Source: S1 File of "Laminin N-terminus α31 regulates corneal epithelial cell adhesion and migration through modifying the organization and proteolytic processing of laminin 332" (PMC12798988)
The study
The authors use adenoviruses to overexpress LaNt α31, a splice product of the laminin α3 gene, in the human corneal epithelial line hTCEpi, and test what it does to adhesion, migration and laminin 332 in the matrix.

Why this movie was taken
To follow LaNt α31 and laminin 332 together in live cells. Cells carry two adenoviral constructs: LaNt α31-eGFP and LMβ3-mCherry (the β3 chain of laminin 332). They were plated overnight on uncoated glass-bottomed dishes and imaged by confocal microscopy (63X) every 20 min. Left panel: LaNt α31-eGFP; middle: LMβ3-mCherry; both are shown inverted, so darker means more signal. Right: merge, LaNt α31 green, LMβ3 magenta, overlap white. The merge panel is black in the last frame. The text gives 12 h in one place and 16 h in others; the file has 55 frames. No clock or scale bar is visible.

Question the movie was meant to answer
Where are LaNt α31 and LMβ3 relative to each other, and how does each signal's distribution behave over time?

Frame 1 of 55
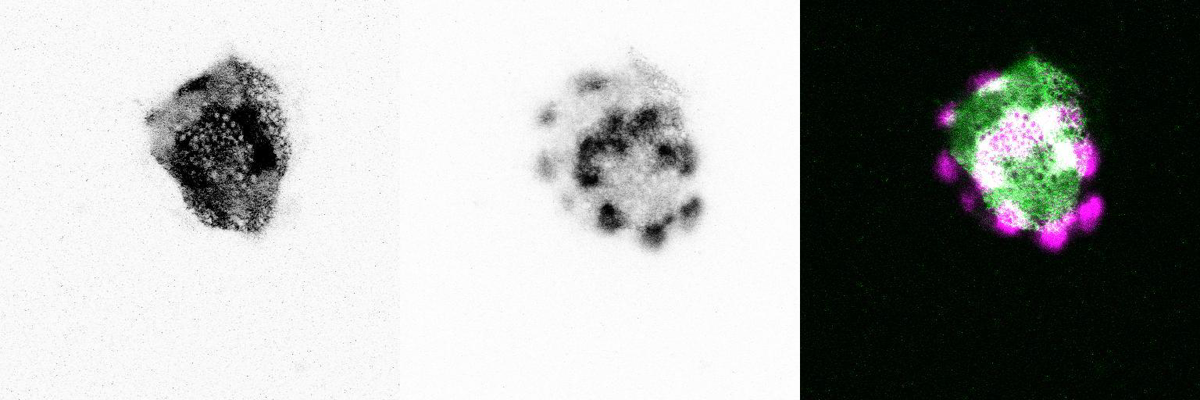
This corneal epithelial cell makes both tagged proteins. Laminin 332 is a trimer (α3, β3, γ2) that in epithelial cells is assembled in the ER, secreted basally and held by α3β1 and α6β4 integrins as adhesive matrix. LaNt α31 carries the LN domain of the longer α3B chain (PMC9788559) but lacks the coiled coil needed to join a trimer, so it probably acts by binding laminin LN domains, including that of β3, and altering how laminins assemble. With an uncoated dish, the matrix must come mostly from the cell itself or adsorbed serum proteins, if present. The movie asks whether the two proteins travel and settle together, and whether either stays put once deposited.

After overnight plating, the cell is compact, with no obvious broad lamellipodium. LaNt α31 fills most of its footprint, is densest centrally, and is excluded from many small round compartments, probably vesicles or vacuoles. LMβ3 is far patchier: clumps overlap LaNt α31 in the cell centre, perhaps partly in the secretory pathway, while a ring of discrete patches lies at and beyond the cell edge. Patches lying outside the cell have almost no LaNt α31, whereas those under its margin partly overlap it, one with a dense LaNt spot. The outer patches are probably laminin already deposited, though blebs or out-of-focus material could look similar. Overlap at this resolution does not prove binding; whether the patches stay behind when the cell moves will be the test.

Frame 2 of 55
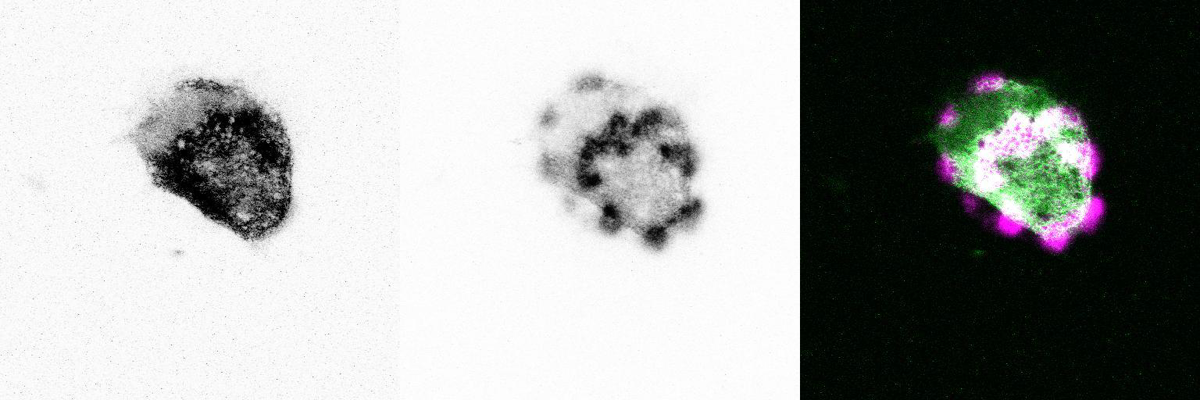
Within 20 minutes the cell has reorganised its body over laminin patches that barely move. LaNt α31 shows the reshaping: the lobe crowded with LaNt-poor compartments has pulled in, fewer of those compartments are visible, and the paler zone on the opposite flank has broadened into a smooth sheet with a darker rim, probably a thin lamella, though a focus shift could contribute. The LMβ3 patches around the edge keep their positions, as expected of laminin 332 anchored to glass, while the faint LMβ3 in the retracted lobe left with the cytoplasm.

The central LMβ3 clumps also hold their arrangement, which weakens my earlier suggestion that they are secretory cargo; some may be matrix beneath the cell. LaNt α31 still overlaps this arc, but its dense spot over one edge patch has thinned by about a third while the LMβ3 there falls less. LaNt at that patch can therefore change within 20 minutes, so much of the signal is probably cell-associated and mobile.

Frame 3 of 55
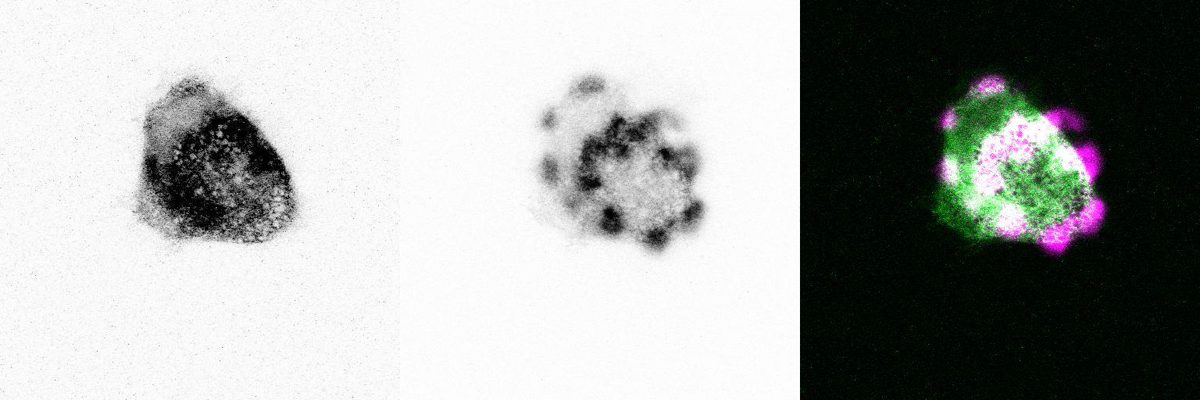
The cell shifts its footprint over laminin that stays put, giving a small version of the test set earlier. Its formerly straight flank pushes out a pale, LaNt-poor, fuzzy-edged margin, probably a new thin lamella, while the opposite shoulder draws in. There the LMβ3 patches keep their places and now lie outside the LaNt α31 outline, which favours deposited laminin 332 over blebs, since a bleb should retract with the cell.

On the advancing side, two LMβ3 patches that had little LaNt α31 now lie under strong LaNt signal. One has a discrete dense LaNt spot, which could mean local recruitment or simply thicker cytoplasm above it. Either way, overlap is gained and lost as the cell body moves, not as laminin moves. LaNt-poor compartments, which left with the withdrawn lobe, now crowd a lower corner, so they have moved within the cell or come back into focus there. The central LMβ3 arc still holds its shape.

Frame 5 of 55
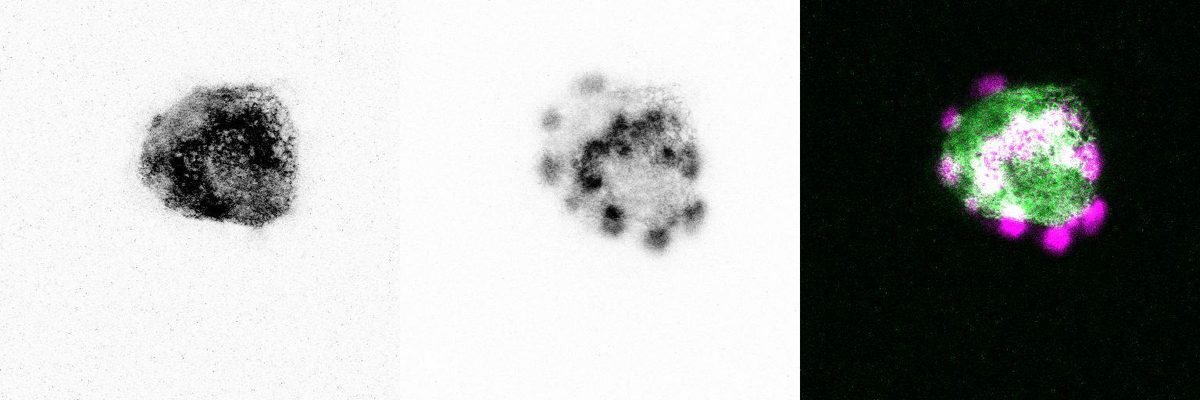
The cell is shifting its protrusions around a nearly fixed laminin footprint rather than migrating off it. Over these 40 minutes it first withdraws one corner, exposing two LMβ3 patches and a thin LMβ3 strand joining them, then pushes out a lobe on the neighbouring flank and draws in its old apex, uncovering another. The LMβ3 patches keep their positions throughout with no obvious LaNt α31 left on the exposed ones, which strengthens the case for anchored laminin and a mainly cell-associated LaNt pool. The dense LaNt spot noted on an edge patch dims somewhat by the end but stays about twice as strong as the cytoplasm around it, so the enrichment lasts as long as the cell covers that patch here.

The LaNt-poor compartments vanish with the withdrawn corner and appear in the new lobe, so they follow the cell's protrusions. Faint LMβ3 in that lobe shows a similar mesh, suggesting both proteins share cytoplasm, perhaps ER, around vacuoles or macropinosomes carrying little of either. LMβ3 therefore probably has a mobile cellular pool as well as fixed matrix.

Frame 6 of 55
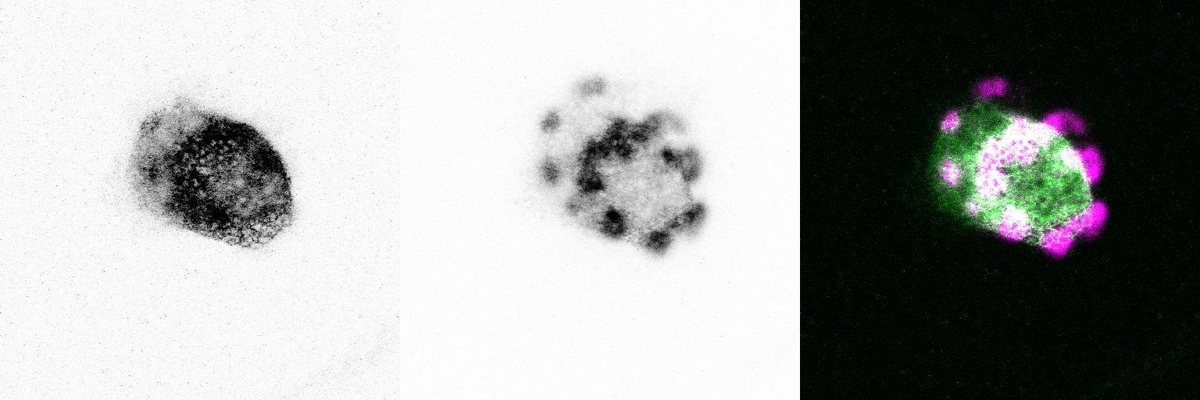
The cell reverses its last protrusion: it withdraws the vacuole-rich lobe, leaving a smooth, LaNt-dense rim, while the opposite flank spreads a paler, probably thin lamella. A LaNt-poor compartment zone now fills the corner next to the retracted lobe, so these compartments again appear at whichever margin is extending.

Retraction leaves an LMβ3 patch outside the cell and clears the faint LMβ3 mesh from that lobe, further separating a mobile cellular pool from fixed matrix. The exposed patch carries little LaNt α31.

Within the pale lamella, however, two LaNt α31 concentrations lie over two fixed LMβ3 patches. Thick cytoplasm is a weaker explanation here, and mCherry bleed-through cannot account for it, because exposed patches of similar or greater LMβ3 brightness show only a trace of signal in the LaNt channel. LaNt α31 may gather where the cell's underside contacts laminin, though tight local adhesion or ruffling could also do this. One of these is the patch that already had a LaNt spot before, so its enrichment has now persisted for an hour under the cell.

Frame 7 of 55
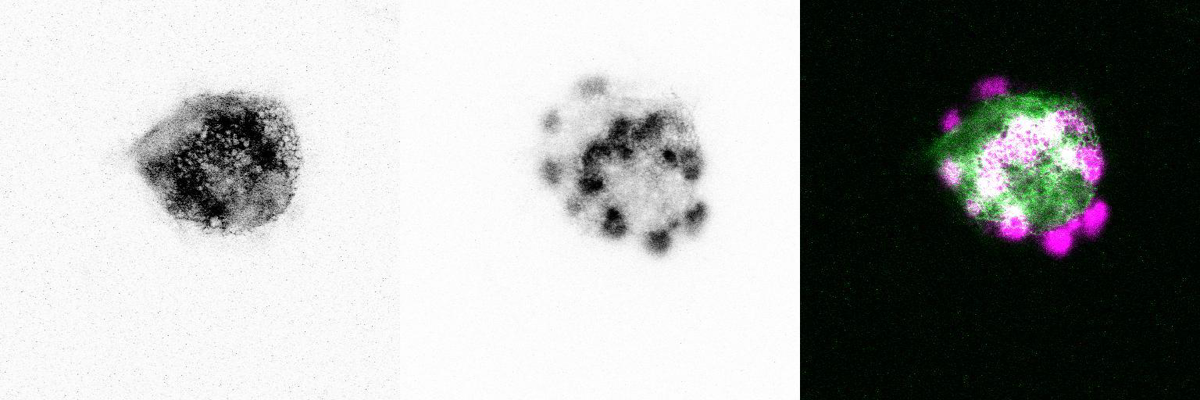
The cell redirects its spreading over the same laminin. It narrows the former pale lamella to a blunt point, withdraws the vacuole-rich corner and pushes out the shoulder between them. LaNt-poor compartments crowd this newly advanced shoulder, and a faint LMβ3 mesh appears with them, supporting a shared cytoplasmic pool that flows into whichever margin extends. The withdrawn corner uncovers more of two fixed LMβ3 patches, both poor in LaNt α31.

The two LaNt α31 concentrations over LMβ3 in the lamella now give a useful comparison. One patch has been uncovered and has lost its LaNt signal although its LMβ3 remains; the other is still beneath the pointed end and keeps a LaNt-dense area. That fits enrichment requiring cell contact, perhaps through secretion, receptor-held protein or tight local adhesion, rather than stable LaNt incorporation into the matrix. Cytoplasm bunching in the retracting point could also explain the retained signal.

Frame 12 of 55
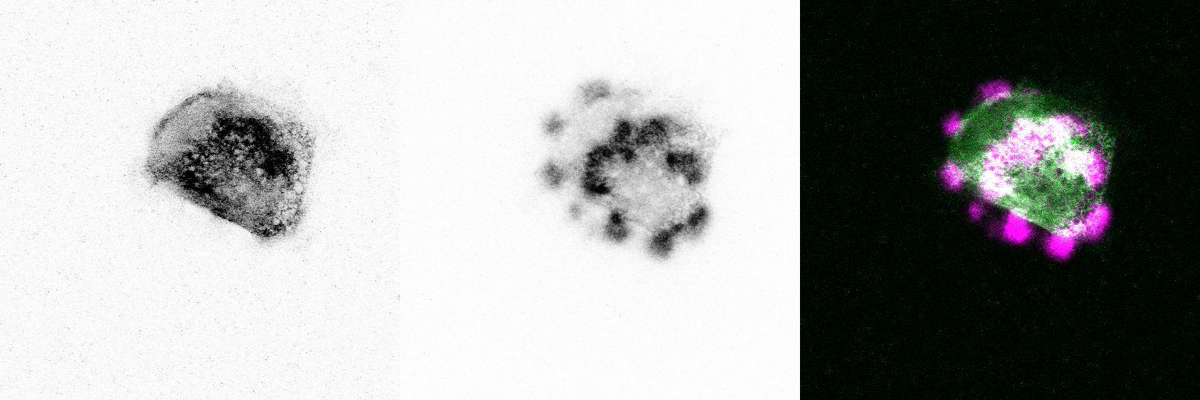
Over these 100 minutes the cell keeps changing its margins without leaving its laminin footprint. It pushes a vacuole-rich lobe toward the lower patches, pulls it back, briefly extends a thin corner across the straight flank, then withdraws that too and spreads on the opposite side. Straight edges repeatedly span the distance between corners near LMβ3 patches, probably actomyosin tension held by integrin adhesion there, though neither is labelled.

The LMβ3 patches and central arc stay in place, while faint LMβ3 speckle follows the LaNt-poor compartments into the newest margin. Patches exposed along the straight flank again carry little LaNt α31. The patch that lost LaNt when uncovered regained a dense spot soon after the cell re-covered it, and its neighbour kept a LaNt-dense area, of varying strength, while covered. Recurrence at fixed sites favours contact-dependent enrichment over bunching in a retracting point, but the dense lamella rim now makes the re-covered site ambiguous.

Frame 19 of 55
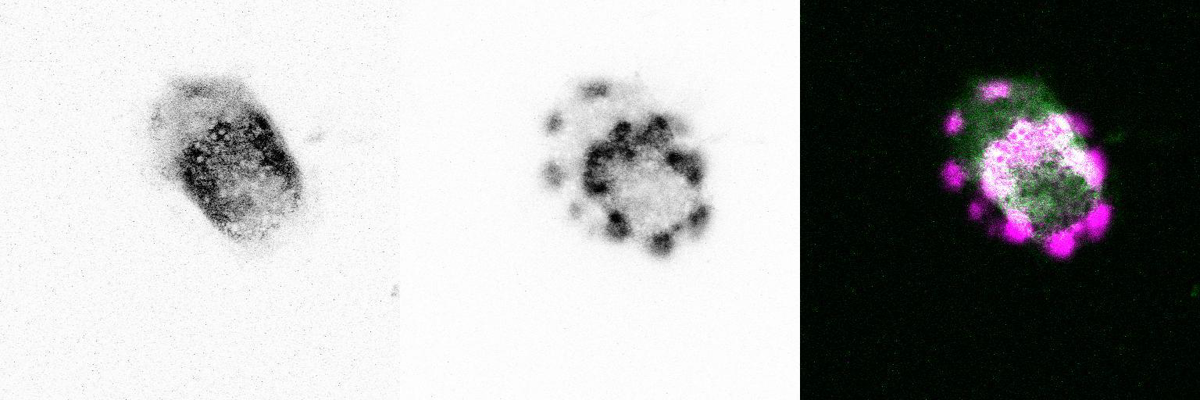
The cell keeps swinging its lamella around the same laminin, and at one site LaNt α31 enrichment becomes clearer. The cell sends a thin thread and then a pointed lamella past the matrix ring, withdraws both, and spreads back over the opposite patches. When re-covered, several of these patches gain local LaNt α31 concentrations. The final one lies over LMβ3 inside the pale lamella, away from its rim, easing the ambiguity of the last note. A neighbouring patch loses its LaNt spot as the cell uncovers it again.

Contact alone is not enough, because the vacuole-rich margin rolls over lower patches without comparable enrichment. Enrichment may need tight adhesion by a thin lamella.

The densest LaNt α31 also remains over the fixed central LMβ3 arc, now around a paler centre. Matrix-linked retention could explain this, but so could perinuclear secretory compartments around an unlabelled nucleus.

LMβ3 enters the brief extensions, yet no new patch remains where they reached, so deposition there is undetectable over this 140 minutes.

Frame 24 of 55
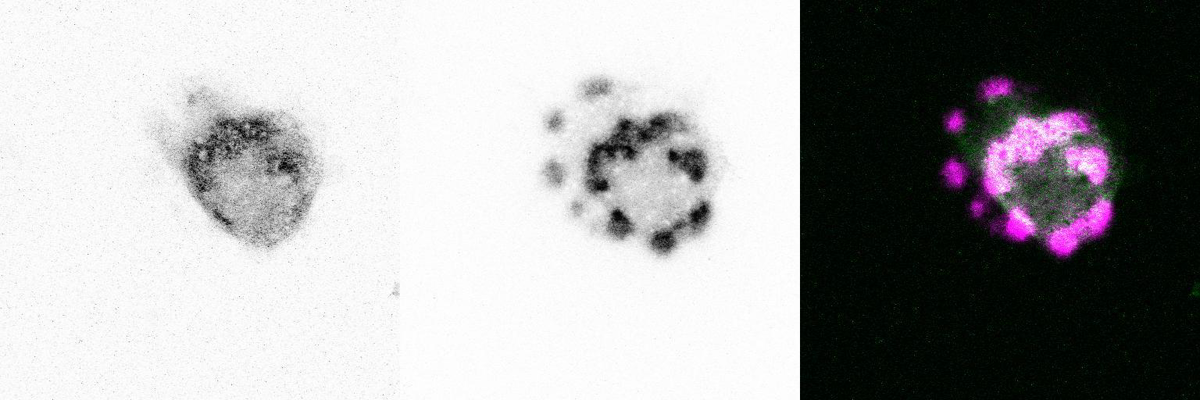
The cell again swings its lamella over the outer laminin, then contracts into a compact body, and LaNt α31 comes to match the inner laminin more closely. The lamella first covers the outer patches, where local LaNt concentrations reappear, then narrows to a point with a fine thread and mostly withdraws. LMβ3 patches stay put, while faint LMβ3 follows the thread. A trace of LaNt remains near the uppermost patch, perhaps lamella remnant rather than matrix.

Within the body, the two broad LaNt-dense arms resolve into a partial arc, a separate cluster and finally a short streak, each over fixed LMβ3. This favours matrix-linked retention beneath the cell over a purely perinuclear pool, although LaNt-poor compartments within the arc show that cytoplasm still contributes. The lowest patches gain LaNt only briefly, where the cell's rim lies over them early in the interval, so laminin alone does not predict it.

LaNt α31 within the cell has been falling steadily since the start, to a little over half its first level, while LMβ3 stays nearly as bright and sharp. A focus change would be expected to dim both, so GFP bleaching or loss of protein is more likely.

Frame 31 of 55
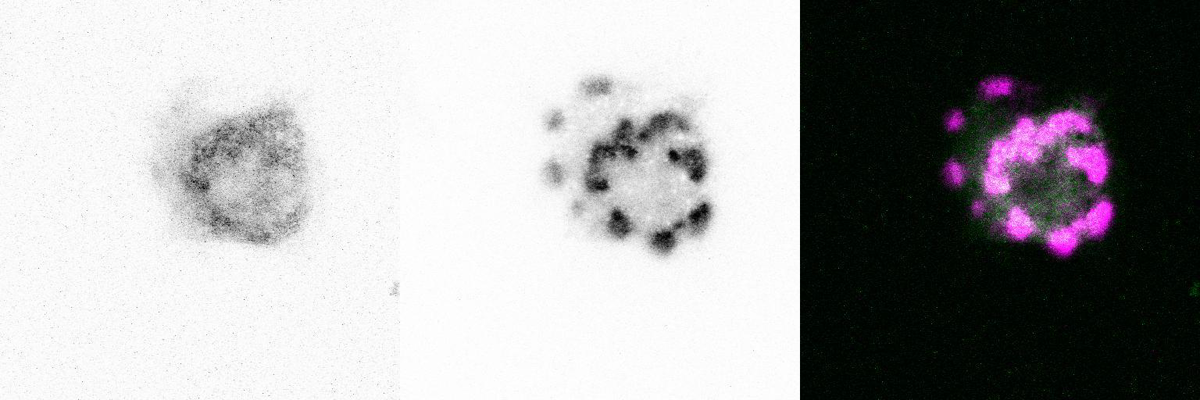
The cell keeps sweeping its lamella over stationary laminin, and LaNt α31 now gathers at lower patches too. Over these 140 minutes the cell spreads a smooth sheet across the upper outer patches, collapses it to a point, extends it again, then turns it toward the lower flank. Under that turned lamella, LaNt α31 forms discrete spots over one outer patch and one lower inner patch. The lowest patch also gains LaNt when it lies under the cell's tip or lower rim, though bunched rim cytoplasm could explain that. Enrichment at these lower sites is intermittent and may depend on local adhesion.

LaNt α31 outlines the inner LMβ3 arc and neighbouring cluster for most of this period. In the last 20 minutes it blurs and drops by about a quarter over the cluster, as LaNt-poor compartments crowd the shoulder above it, while over most of the arc it holds and the LMβ3 stays sharp. A change in the cytoplasm above the cluster is probably enough to explain this, with local release or a small focal shift also possible.

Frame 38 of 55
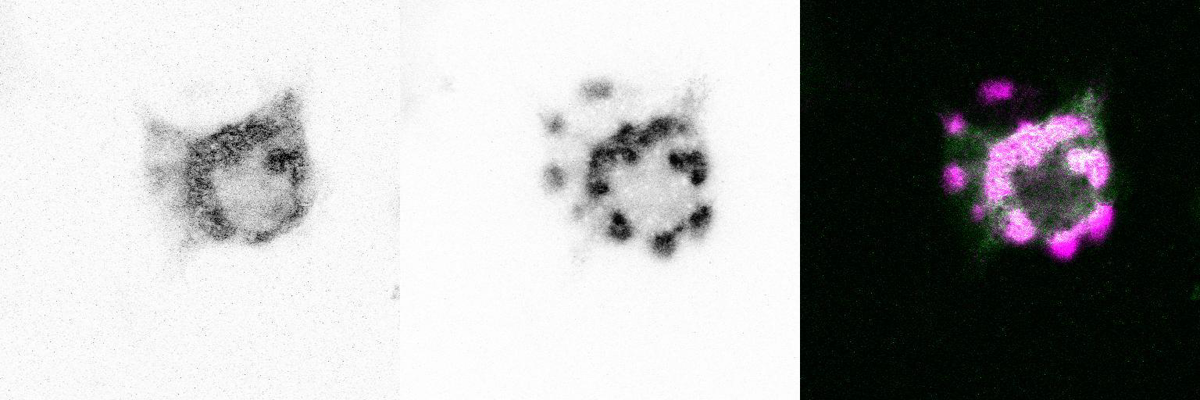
LaNt α31 sharpens over the cell's inner laminin. Within 20 minutes the cluster that had blurred is marked again, and LaNt then forms a broken ring over arc and cluster, with a hooked streak matching the LMβ3 shape on one side. LaNt also brightens by about a quarter while LMβ3 changes little, so bleaching alone cannot explain the earlier fading; new synthesis or redistribution toward the underside could. Its granular texture and the pale, probably nuclear, centre mean perinuclear cytoplasm still contributes.

Meanwhile the cell spreads a sheet over the outer patches, then swaps it for thin spikes in successive directions, ending with two horns joined by a concave edge, as expected if tension pulls between anchored corners. When the body briefly withdraws from the lower patches, they lose most of their LaNt, then regain it on re-covering 20 minutes later. The established LMβ3 patches stay fixed. Faint LMβ3 enters the spikes, and a weak haze just outside the upper shoulder, seen when the cell leaves it uncovered, is now about three times its early level, possibly slow new deposition. This supports reversible, cell-dependent LaNt enrichment over stable laminin.

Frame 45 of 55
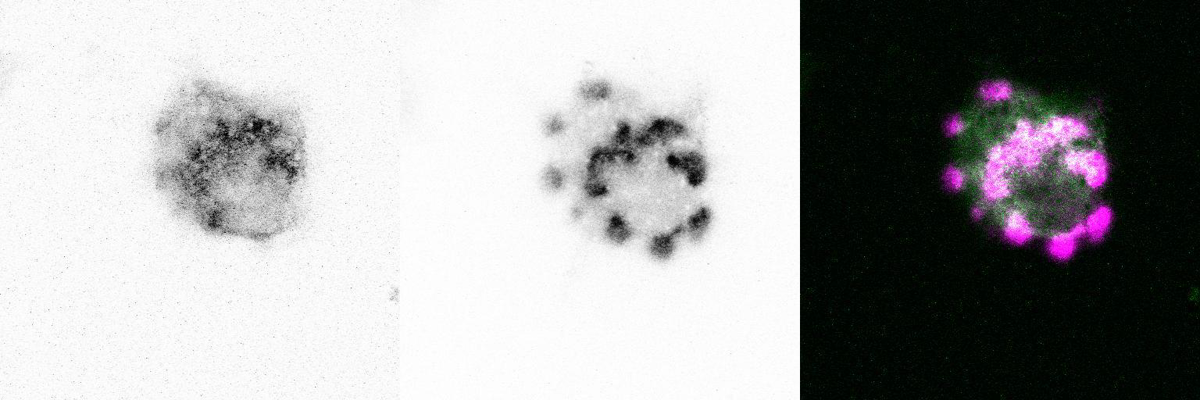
The cell keeps redirecting its lamella over stationary laminin 332, and LaNt α31 now marks three outer patches at once. Over these 140 minutes the cell replaces its two horns with a sheet, contracts, then spreads again over the outer patches. Late in the interval, discrete LaNt spots lie over all three LMβ3 patches within this pale lamella, where thick cytoplasm explains them poorly; 20 minutes later they are weaker though still largely covered. Probably the cell's underside gathers LaNt transiently at laminin contacts, although locally tight adhesion could look the same.

On the opposite side, the lowest patches lose most of their LaNt as the cell margin pulls inward, while their LMβ3 stays. LaNt continues to follow the inner arc and neighbouring cluster. It briefly dims over the arc, but the LMβ3 there is dimmer too and both recover within 20 minutes, so a focal shift probably explains this dip rather than release from laminin.

The faint LMβ3 outside the upper shoulder is still there when the cell contracts away from it, and slightly stronger, so it is more likely a growing deposit than protein passing through an extension.

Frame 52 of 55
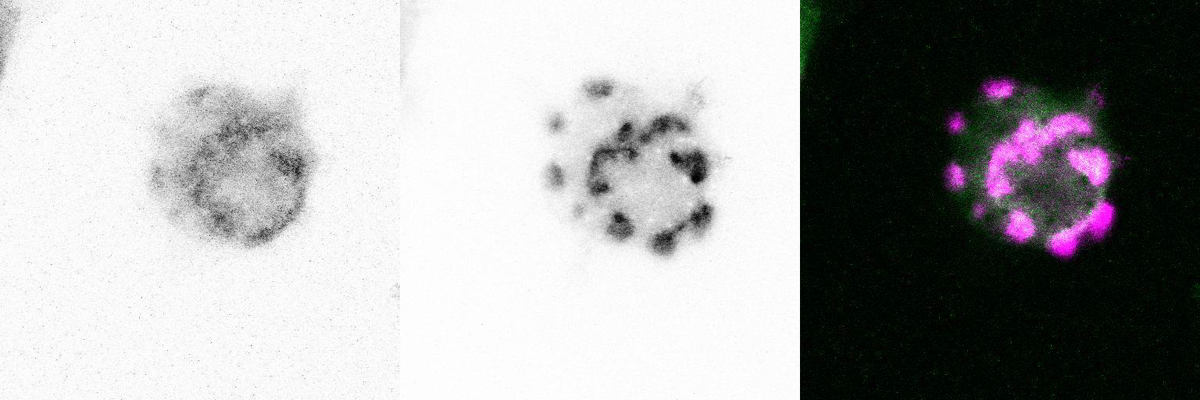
LaNt α31 sharpens over the inner laminin and then becomes more diffuse, while the LMβ3 pattern hardly changes. Within 40 minutes the cell narrows to a pointed apex, and LaNt clumps match the arc, the neighbouring cluster and a lower inner patch. The cell then spreads a squarish sheet over the outer patches and repeatedly reshapes it, and LaNt fades over the arc, where LMβ3 dims slightly too, but least over the cluster. Two outer patches gain LaNt spots up to about twice their surroundings as the sheet covers them, lose that contrast an hour later while still covered, and one has regained it at the end. Cover alone is therefore insufficient.

On the opposite flank, LaNt ends as a rim band over the lowest patches and the thin LMβ3 strand that has joined them since early on; the strand has been uncovered before without disappearing, so it is matrix that the cell rim now follows.

The faint LMβ3 outside the upper corner persists when the body pulls in and is now about four times its early level, while nearby bare glass hardly changes. This is probably slow new laminin deposition, with retraction-fibre remnants as an alternative.

A LaNt-expressing neighbour, with only faint LMβ3, repeatedly enters the field without visible contact.

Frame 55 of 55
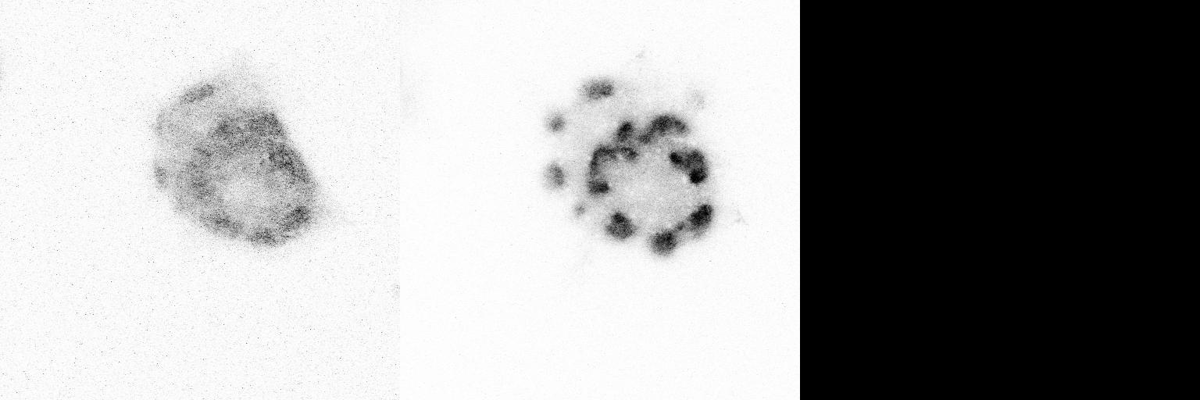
The cell makes one more cycle of spreading and contraction over fixed laminin 332, and LaNt α31 again resolves into local concentrations over it. It spreads a sheet with a LaNt-dense rim near the uppermost patch, rounds up, then extends over the outer patches while drawing its opposite flank straight. LaNt finishes as a discrete spot over the uppermost patch, with a smaller one at the edge over a lateral patch. The merge is missing here, so this match comes from comparing the separate channels.

The LaNt rim band breaks into spots over the lowest patches, while the LMβ3 strand between them is unchanged, so LaNt is rearranged there over matrix that stays put. The faint upper-corner LMβ3 remains outside the straightened flank with almost no LaNt, now about five times its early level, which supports slow deposition at this corner, though a retraction fibre could contribute.

Overall, this movie shows LMβ3 fixed in place, with a little added at one corner, and changing LaNt enrichment, usually where the cell covers laminin. Reversible binding is plausible, but direct binding and exchange remain unproven.

